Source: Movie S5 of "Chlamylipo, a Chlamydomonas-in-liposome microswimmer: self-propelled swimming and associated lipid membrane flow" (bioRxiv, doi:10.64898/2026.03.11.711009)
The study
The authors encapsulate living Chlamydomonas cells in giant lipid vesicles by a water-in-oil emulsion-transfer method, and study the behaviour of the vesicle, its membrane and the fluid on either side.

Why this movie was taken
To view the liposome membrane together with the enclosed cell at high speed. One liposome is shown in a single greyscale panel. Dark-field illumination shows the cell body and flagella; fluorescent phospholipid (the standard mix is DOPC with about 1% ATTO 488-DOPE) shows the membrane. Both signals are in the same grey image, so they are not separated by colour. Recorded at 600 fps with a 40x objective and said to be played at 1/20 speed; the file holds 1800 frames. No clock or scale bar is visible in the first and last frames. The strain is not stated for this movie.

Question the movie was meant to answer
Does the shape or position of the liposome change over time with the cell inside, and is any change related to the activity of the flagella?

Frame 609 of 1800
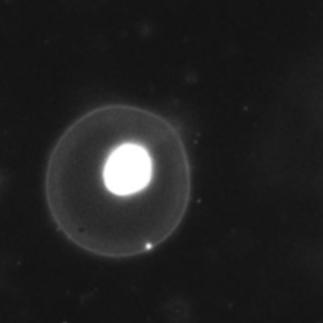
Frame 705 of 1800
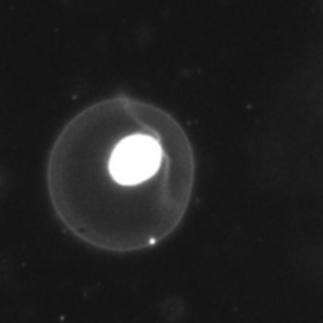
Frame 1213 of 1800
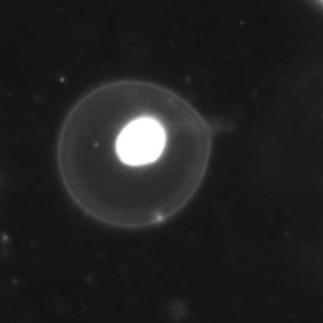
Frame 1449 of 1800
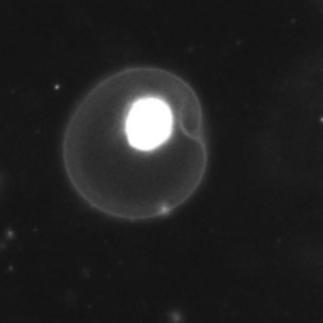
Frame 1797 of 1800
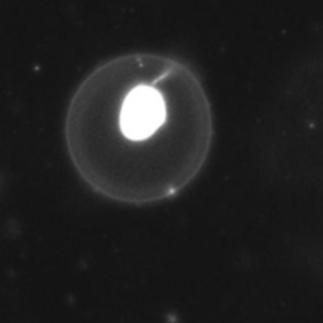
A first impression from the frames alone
The vesicle's path zigzags with the cell's wobble, so the enclosed cell steers the liposome about three times per second. Seen, read by eye from the outline in the contact sheets with an error of about 0.3 µm: the sideways position of the vesicle centre steps toward the side the anterior end faces when the axis leans that way (about 1283-1386 and 1489-1591). It stalls or steps slightly back when the axis leans the other way (about 1386-1489 and 1591-1694). The sideways steps are about 0.5-1 µm. Forward progress nearly stalls from 1540 to 1643 and resumes afterwards, and the kymograph line of the rear rim is slightly uneven. Inference: thrust follows cell heading within a few beats. That is stronger evidence for propulsion than total distance, because drift cannot know the wobble phase. The path may be a helix in three dimensions, as for free Chlamydomonas. Tents bias the apparent centre, so the rear rim should be used.

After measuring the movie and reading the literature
Swimming liposome zigzags with its alga's wobble
In one movie, a liposome pushed by an alga inside it weaves from side to side about three times a second, at the same rhythm as the alga's wobble; the authors already note this for a sister movie, and the sideways motion runs ahead of the alga's visible tilt instead of following it.

A free Chlamydomonas rolls as it swims and can follow a helix when its rotation axis and velocity are not parallel (PMC7617974). The question is whether that wobble shows in the path of a liposome pushed from inside.

In this one vesicle it does, over about eight cycles. I fitted circles to the rear rim and averaged over about one beat. The vesicle advances at about 4.7 µm/s and swings sideways with a period of 208-212 file frames, about 2.9 Hz, in 10 of 10 fits; the amplitude is 0.16-0.21 µm in nine of them. The cell axis wobbles with the same period and the two stay locked at 0.97-0.98. Nearby debris does not share the swing, which argues against stage shake, although its average motion is opposite to the vesicle's and I cannot explain that. Movie S3 shows a lateral wave at 1.88 Hz on both legs, and one paralysed cell's vesicle barely moves at 2-4 Hz. The locking itself was not tested in any second vesicle.

Two parts of the reader's account do not hold. First, the vesicle does not reliably step toward the side the cell faces. The four named windows have the stated step direction, but cell and step clearly agree in only two; in 1387-1489 the vesicle goes left while the cell sits to the right. Second, thrust does not follow heading with a delay. Lateral velocity leads the axis by 41-50 degrees, in eight of eight cycles. The lead appears in nine of ten arc fits and reverses in one, the short right-rear arc with free radius. It survives use of one least-deformed frame per beat, so within-beat deformation alone does not make it; but it grows when the front rim is included, so slower shape bias remains possible.

The cause of the lead is untested. Passive carrying of the vesicle by the cell, shape bias, and projection of a helix with force and axis in different planes all fit. The two-term fit is good, but a locked narrow-band signal would be fitted by any such pair.

The main finding is in the source: the Movie S3 legend reports a wavy path tied to cell rotation, Fig. 2a plots it, and the Discussion mentions precession. Fig. 3, on this vesicle, shows only protrusions. What is left is a phase measurement from one vesicle in projection. A second vesicle, or a 3D view, is needed.

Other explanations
(1) Stage shake or shared bulk flow makes the zigzag: would give debris a positive in-phase motion of about 0.8 px; found -0.69. 0.03. (2) Protrusions bias the circle centre and make the whole zigzag: period the same in 10 of 10 fits and in quiet frames; amplitude does vary with arc (0.9-1.9 px). 0.07.
For the phase lead only, given that the zigzag is real: (3) shape bias adds a position term: supported by the larger coefficient with the full rim (0.17-0.18 against 0.10-0.12) and by one arc reversing the lag; 0.4. (4) Passive displacement of the vesicle as the cell shifts inside it; fits equally well; 0.25. (5) Force and body axis not coplanar in a precessing cell, seen in projection; 0.3. (6) Thrust strictly following heading with a delay: wrong sign in 8 of 8 cycles and 9 of 10 fits; 0.05.

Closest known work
Nearest: the source preprint (opened), and its published version PMC13333194 (passages opened, figures not). Same: wavy path tied to cell rotation (S3), precession mentioned. Differs: no measurement of path against cell axis was found. Left as new: only the S5 locking figure and the sign of its phase, from one vesicle. PMC7617974 (passages opened): model of free Chlamydomonas; helices require rotation and velocity not parallel; no container. PMC9407364 (passages opened): E. coli in vesicles swim tube-first with velocity parallel to the tube; different mechanism. PMC8860840 (passages opened): theory of an off-centre squirmer in a drop with separate swimmer and drop velocities; no experiment. PMC7892747 (abstract and opening only): axisymmetric squirmer in a drop.

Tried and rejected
Stage shake. Protrusions as sole cause. Forward-speed modulation at about 6 Hz: present with one radius choice, 3 Hz with the other, not claimed. First S3 trackers failed; the peaks printed in a check come from a broken track and are not used; an annulus template worked, with a glitch near 5 s. Selection by low fit residual gave unphysical amplitudes because of gaps, not used. S8 fit crashed. All 40 calls are spent, so S8, the unopened figures and movies S2, S4, S6, S7, S9, S10, S12 could not be added.

